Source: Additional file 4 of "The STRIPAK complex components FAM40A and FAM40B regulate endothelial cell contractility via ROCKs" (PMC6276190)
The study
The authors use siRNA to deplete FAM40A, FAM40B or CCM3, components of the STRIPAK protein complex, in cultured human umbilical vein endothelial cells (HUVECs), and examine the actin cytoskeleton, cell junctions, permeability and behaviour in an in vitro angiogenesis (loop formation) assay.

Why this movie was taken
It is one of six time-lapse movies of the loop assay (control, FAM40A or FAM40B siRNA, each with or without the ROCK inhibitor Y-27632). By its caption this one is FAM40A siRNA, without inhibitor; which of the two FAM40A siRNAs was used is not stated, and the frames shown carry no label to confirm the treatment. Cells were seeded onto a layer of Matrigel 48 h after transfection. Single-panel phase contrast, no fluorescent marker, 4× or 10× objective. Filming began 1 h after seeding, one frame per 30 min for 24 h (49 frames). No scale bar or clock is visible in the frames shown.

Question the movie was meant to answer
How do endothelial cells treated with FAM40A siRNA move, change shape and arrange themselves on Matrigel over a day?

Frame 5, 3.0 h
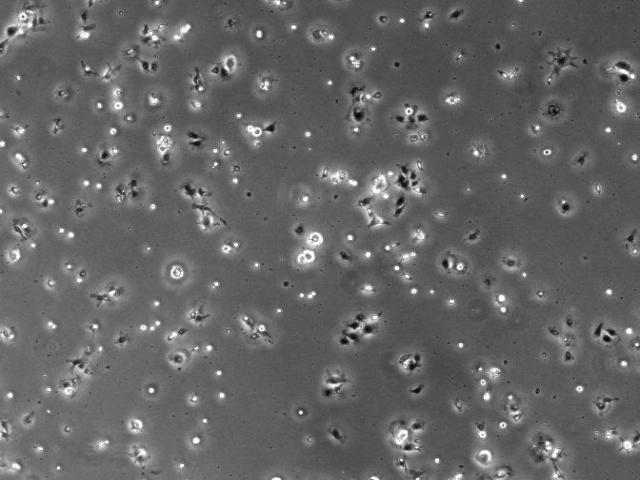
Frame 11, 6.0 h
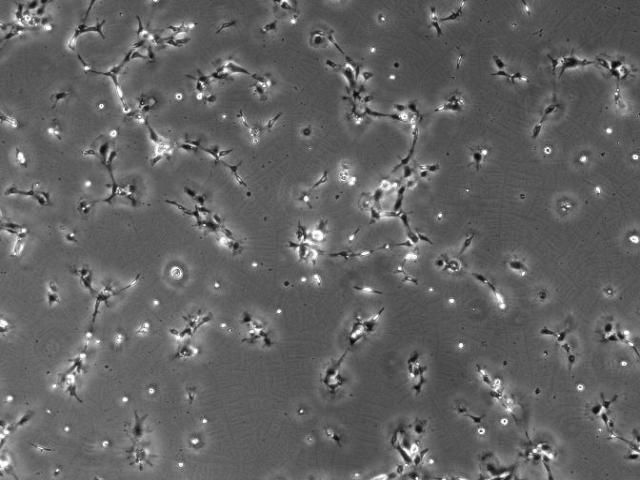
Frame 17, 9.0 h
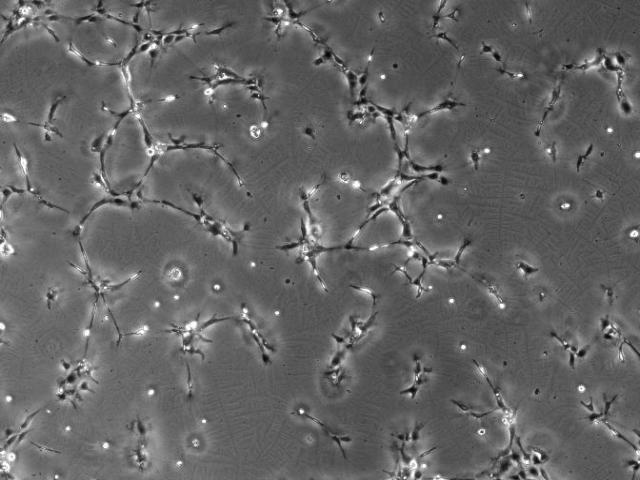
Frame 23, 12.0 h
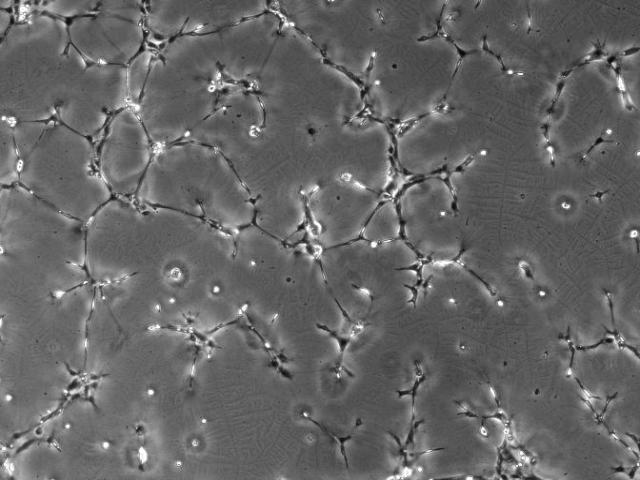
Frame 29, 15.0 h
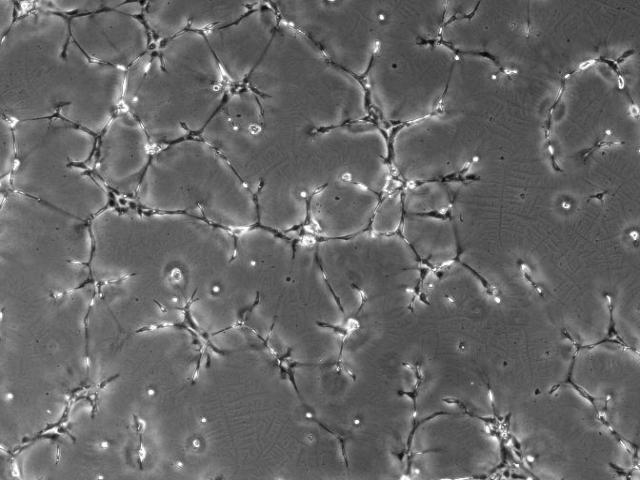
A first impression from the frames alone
Faint gel lines span a gap before a cell process crosses it. Frames: at about 8.5–9.5 h fine parallel lines lie in the gap between the two groups, aligned with the axis joining them; by 10.5 h a thin cell process runs along that axis. Established: cells can align or strain matrix between them, and such strain can guide neighbours. Inference: traction may lay a mechanical track here before contact. Alternatives: the lines are unresolved thin processes already touching, or general gel texture, which also appears where no link forms.

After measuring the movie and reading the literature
Gel lines precede one link but don't guide it
Fine parallel lines do appear in the gel between two groups of vessel cells hours before they join, but the arm that finally joins them crosses those lines at about 25 to 30 degrees, similar lines cover much of the gel, and across the field links do not follow them better than chance can explain.

Endothelial cells on Matrigel gather into cords and join across gaps. The first reader saw faint lines between a cord end and a clump, and proposed that traction lays a track that a cell process then follows. The decisive tests, labelled matrix, an actin marker or release of tension, cannot be run on this movie, and the tests that could be run do not support guidance.

The lines are real in this one gap. They appear by 4.5 h, earlier than stated, and hold a direction of 0 to 5 degrees over frames 11-18, with the same pattern recurring from frame to frame. They match the axis joining the two tips; this gap gives the two strongest alignments of 833 measurements at 164 sites.

The link does not follow them. It starts at 10 to 11 h from another branch of the cord and slopes at 24-32 degrees as the lines fade. One fine strand at 9.0-9.5 h lies among the lines and may be a thin process, but it does not become the link.

Nor are the lines special to gaps that close. Fine, often crossed lines cover much of the bare gel at 9 h, and 2 of 6 strongly aligned sites linked within 6 h. Among 37 linked sites, 11 links lay within 20 degrees of the earlier lines, and links matched the plain gap axis better (16 against 28 degrees). Gaps that later linked were slightly better aligned, but the difference spans zero once gap width and horizontal image bias are allowed for. In siFAM40B short gaps the relation was reversed. A weak guidance effect is therefore not excluded, only unsupported.

What makes the lines is untested. Gel wrinkling or bundling by contractile cells fits best, but specks in the gel showed only a borderline shift toward cells (0.72 px, interval -0.03 to 1.37), similar to the inhibitor-treated siFAM40A well. Radial alignment rises over time here and in movies without visible lines, so it is not specific evidence. The crossed pattern was seen in this movie and in none of the other five by eye; with one field per condition this cannot be credited to FAM40A loss.

The paper marks Matrigel deformation by FAM40-depleted cells in Fig. 7b but does not discuss lines between groups. Gel remodelling during HUVEC network assembly is published (PMC6327038), and cells following stretch lines across a gap were modelled (PMC4133044). What remains is the timing of lines in one gap and a weak negative on guidance.

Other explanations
1) Mechanical track guiding links (about 8%). For: in this movie gaps that link 3+ frames later are better aligned (difference in S 0.062, site-bootstrap CI 0.004-0.130; 0.046 without this site); links tend weakly toward line direction (p 0.084-0.105 in the larger sets). Against: adjusted for distance and horizontal bias 0.038, CI -0.015 to 0.099; AUC 0.58, same as distance; links follow the plain gap axis more closely than the lines (16 vs 28 deg); this bridge crosses the lines. Other movies: siFAM40B shows the opposite sign (-0.148 vs -0.056, p 0.23; short gaps -0.177 vs 0.037, p 0.018), control p 0.87 (16 gaps), siFAM40B+Y weak positive p 0.09.
2) Unresolved thin cell processes already touching (about 12%; likelier for the single strand at frames 17-18). Against: many evenly spaced lines lasting 5 h, also in cell-free areas. Without an actin marker not excluded.
3) Optical, compression or gel-preparation texture that is not cell-driven, such as gel drying or swelling (about 15%). For: block-edge ratio 1.31 and horizontal bias 0.35 at frame 1, and this gap is horizontal; only this well shows the crossed pattern. Against: many angles, frame-to-frame persistence, growth as bias falls to 0.20; estimated frame-to-frame shift at most 0.3 px, though that estimate is dominated by cells.

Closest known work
PMC6327038 (opened), nearest: HUVECs on Matrigel deform and recruit matrix while networks assemble, tracked with beads; it discusses aligned fibers between neighbouring cells and contact guidance. Same: gel remodelling during network formation. Differs: labelled matrix and perturbations; no FAM40A depletion.
PMC4133044 (opened): model in which stretch lines bridge a lacuna and cells preferentially follow them; cites Vernon and Sage for ECM ribbons radiating from endothelial cells in Matrigel. Same: the reader's hypothesis. Differs: here the bridge does not follow the lines.
PMC6834294 (opened): Matrigel patterning as a readout of contractility; HUVEC and gel co-move.
PMC1871009 (Vernon and Sage 1995): could not be opened.
Left as new: only the timing of the lines in one gap of this movie, and a weak negative on guidance.

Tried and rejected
First gap survey gave no output; rerun. Stage drift as source: rejected (median speck drift 0). Simple linked/unlinked comparison, p 0.0018, counts repeated gaps as independent; site bootstrap and adjustment weaken it to an interval spanning zero. Four hand-picked specks near the gap moved 1-4 px, but the field-wide test of 122 specks does not exclude zero pull, so the four are not used as evidence of traction; tracking over 12 frames can also jump to a wrong speck. Rise of radial alignment as proof of traction: dropped, as it also rises in other movies. Link detection is automatic and was not checked gap by gap. Cross-movie contrast cannot be assigned to FAM40A: one field each, with differing cell density and possibly focus or gel.

